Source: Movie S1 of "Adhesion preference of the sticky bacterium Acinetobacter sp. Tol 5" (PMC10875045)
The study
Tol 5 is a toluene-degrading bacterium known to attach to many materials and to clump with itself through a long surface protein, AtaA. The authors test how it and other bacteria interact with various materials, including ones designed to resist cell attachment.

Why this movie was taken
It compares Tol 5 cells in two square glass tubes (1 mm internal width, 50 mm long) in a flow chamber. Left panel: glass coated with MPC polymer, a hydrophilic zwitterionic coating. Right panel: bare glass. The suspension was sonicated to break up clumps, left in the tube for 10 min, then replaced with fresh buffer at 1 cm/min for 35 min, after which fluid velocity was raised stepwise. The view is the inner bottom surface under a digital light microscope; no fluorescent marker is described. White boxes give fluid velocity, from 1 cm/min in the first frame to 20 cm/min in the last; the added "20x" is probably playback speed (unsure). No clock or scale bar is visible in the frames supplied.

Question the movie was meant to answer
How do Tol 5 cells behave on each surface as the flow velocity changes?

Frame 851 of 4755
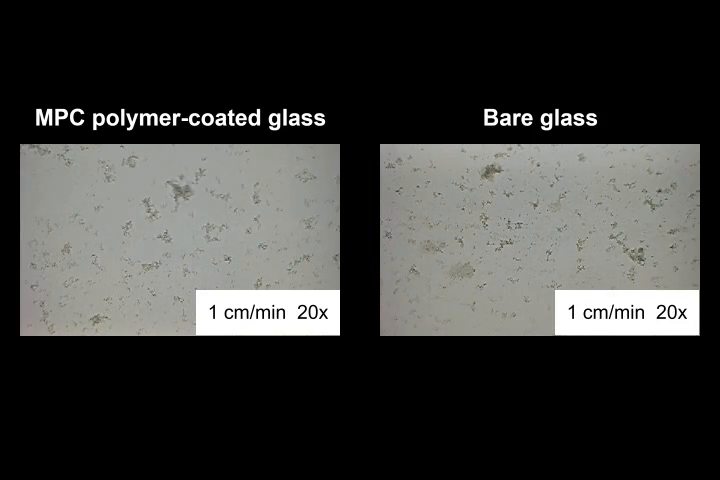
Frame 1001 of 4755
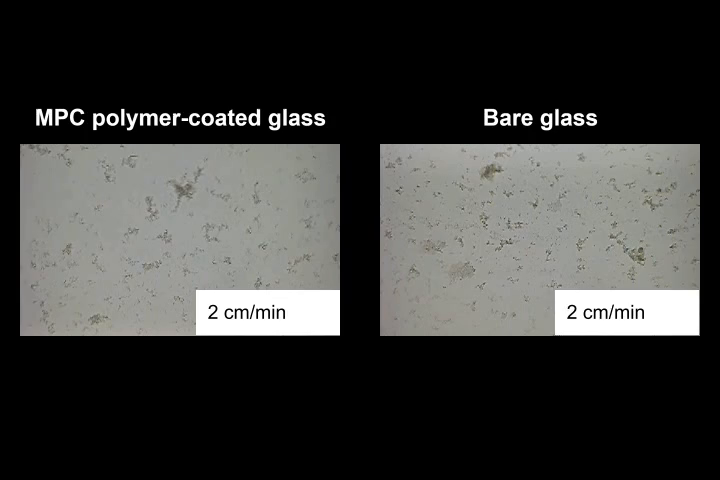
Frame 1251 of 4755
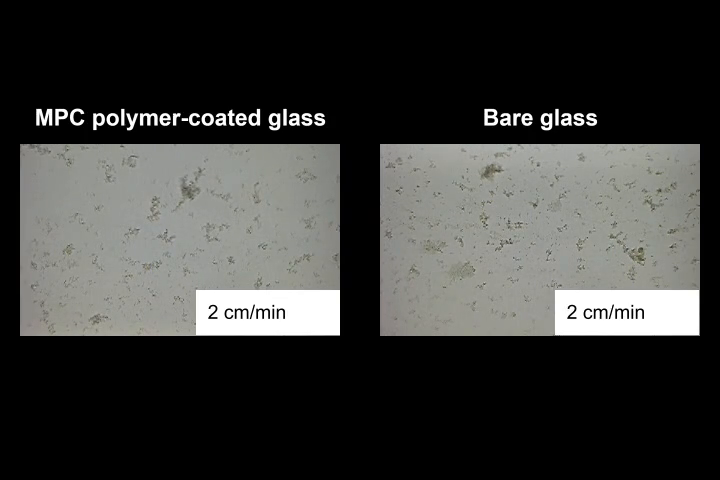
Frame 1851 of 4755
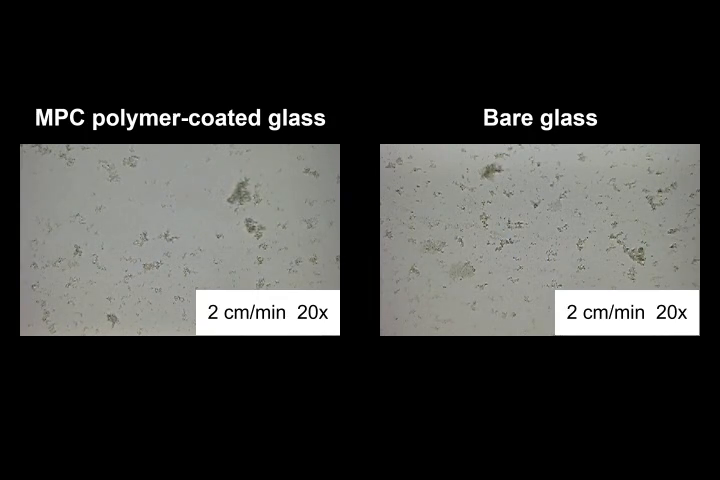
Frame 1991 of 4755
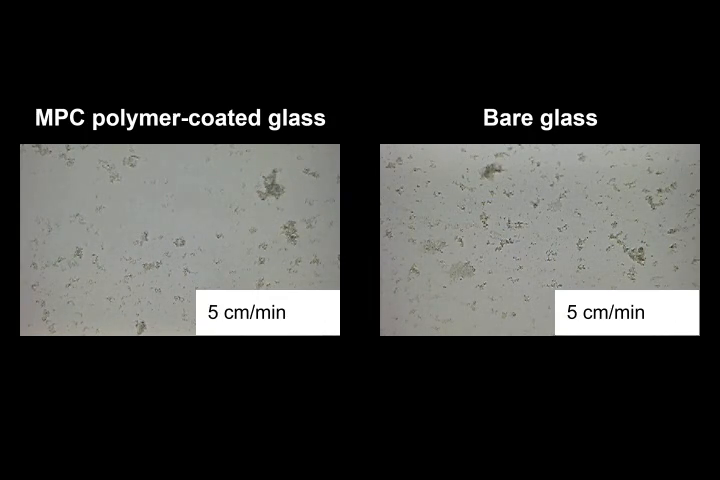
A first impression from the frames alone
Clumps on the non-adhesive coating creep far slower than free rolling allows, so the polymer still holds Tol 5 through short-lived contacts. Seen: at 1 cm/min the largest aggregate advances only about its own width over several hundred frames labelled 20x. At 2–20 cm/min clumps alternate slips and halts. Established: in a 1 mm square tube at 1 cm/min the wall shear rate is of order one per second, so a clump rolling freely on the floor should travel roughly its own radius each second, whatever its size. Inference: if 20x is playback speed and the video rate is ordinary, the observed creep takes minutes, perhaps a hundred times slower. Weight and friction may explain this at 1 cm/min. Drag rises with flow while weight does not, so halts at 10–20 cm/min point to real but brief bonds, or to a few bonding sites. The coating may then weaken or shorten adhesion rather than abolish it, giving something like rolling adhesion.

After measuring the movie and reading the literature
Some clumps creep on a "non-stick" coating
On a coating meant to repel cells, some clumps of a sticky bacterium creep in starts and stops, tens of times slower than free rolling would allow, while others leave fast; something still holds the slow ones, but the movie cannot show what.

The control that would decide this, clumps without AtaA or inert clumps on the same coating, was not filmed. There is one tube per surface, no scale bar and no second movie. What follows is therefore a measured behaviour with an inferred cause.

On MPC-coated glass some Tol 5 clumps creep. I followed 34 slow tracks from 2 to 20 cm/min, and all moved below one twentieth of radius times shear; 23 showed both a clear pause and a slip. Their medians, 0.0056, 0.0074 and 0.0036 at 2, 5 and 10 cm/min, compare with about 0.5 for a freely rolling sphere (established hydrodynamics), a shortfall of 40-140 fold depending on frame rate. The largest aggregate behaves likewise at 1 and 2 cm/min. The 20x label behaves like time-lapse, since unlabelled blocks barely change.

This does not describe the whole population. The tracker cannot follow fast clumps, so "34 of 34" is partly built in. At 5 and 10 cm/min, 73 and 60 objects appear in a single sampled frame on MPC and none on bare glass. At 2 cm/min most followed objects stay put, 36 of 51. Bare glass is not perfectly still either: 4 to 6 tracks per block shift 3-10 px at 5-20 cm/min, and one moves 10 px or more.

What holds the slow clumps? Weight is a weak candidate at 5-10 cm/min, where estimated drag exceeds it at every scale tried, but it remains possible at 1 cm/min. Some adhesion is likely (inference). Whether clumps hold the polymer, its defects or other cells is open. Pauses were not tied to material just downstream once tested by track (3 of 7, 7 of 11, 5 of 8), and my earlier pooled signal at 10 cm/min vanished. Nor did paused footprints hold more residue at 5 or 10 cm/min (0 of 9, 1 of 6), though they did at 2 (4 of 5). These nulls weaken the rivals only modestly, because single cells may be unresolved.

The source paper already states that Tol 5 adheres weakly to MPC, slips at 2 cm/min and rolls off at 5 or more, and its force data show a small residual force. It gives no speeds or pauses. Similar slow surface motion has been read as weak, short-lived bonding in FimH E. coli. What is left as new is the comparison with free rolling: a quantified new case of a known kind, modest in interest.

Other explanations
1. Grip through other cells on the floor. For: the paper says rolling clumps take up adhered ones; one clump slows behind another at frames 3409-3457; pooled steps at 10 cm/min gave p=0.0035. Against: that pooled result used dependent steps and fails when paired by track with the clump's own pixels removed: more downstream material when still in 3 of 7 tracks at 2, 7 of 11 at 5 (p=0.07), 5 of 8 at 10 cm/min (p=0.87). Single cells may be below resolution. Main cause 0.2.
2. Fixed sticky sites or coating defects. For: 17 of 101 small spots remain to the end; upper field clears first. Against: footprints of pauses hold more left-behind material than those of slips in 4 of 5 tracks at 2, but 0 of 9 at 5 and 1 of 6 at 10 cm/min. Shared pause sites: 0 of 2 passes, too few to judge. Main cause 0.15.
3. Weight and friction, including rocking of irregular clumps. Possible at 1 cm/min (drag/weight 0.3-10); at 5-10 cm/min drag exceeds estimated weight. No passive-clump control. 0.08 above 5 cm/min.
4. Wrong time base or locally lower shear: would need errors of tens of times. 0.05.
5. Stage drift: bare panel shifts as a whole near frames 600-800; MPC clumps pass fixed neighbours, so excluded for them.

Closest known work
Nearest, opened: PMC10875045 (the source). Same: weak adhesion, slipping and rolling on MPC. Left as new: only the measured slowness relative to free rolling and the pause-slip counts.
- PMC5974025 (opened by passages): Tol 5 clumps in square tubes settle and stick to glass. Differs: no repellent coating; no creep found in the passages read.
- PMC5516326 (opened by passages): AtaA adhesion reversed by low salt. Differs: static washing.
- PMC13028879 (opened by passages): cites Nejadnik et al. 2008 for bacteria sliding and rolling at high shear; that work was not opened. Differs: single cells on glass.
- PMC4786642 (opened by passages): slow surface motion of FimH E. coli, described as consistent with rolling through weak, short-lived mannose bonds. Differs: specific receptor, single cells.
- PMC1855705 (weak rolling adhesion) could not be opened. PMC7013535: abstract only.

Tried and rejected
- Neighbour-caused pauses: pooled p=0.0035 at 10 cm/min did not survive pairing by track (5 of 8, p=0.87).
- Pauses over left-behind material: 4 of 5 tracks at 2 cm/min, but 0 of 9 at 5 and 1 of 6 at 10.
- Shared pause sites: 0 of 2, uninformative.
- Automatic 1 cm/min tracks: mislinks.
- The 10 cm/min track of radius 31.8 px: label/dark-clump artefact, removed.
- Creep unique to MPC: no; small creep on bare glass at 5-20 cm/min.
- Catch bonds: not testable, because fast clumps leave. Larger clumps move faster (Spearman 0.39-0.48 at 2-10 cm/min), though n includes still and possibly fused objects.
- Drift: bare tile correlation 0.05 across its shift, 0.80-0.91 in later blocks.

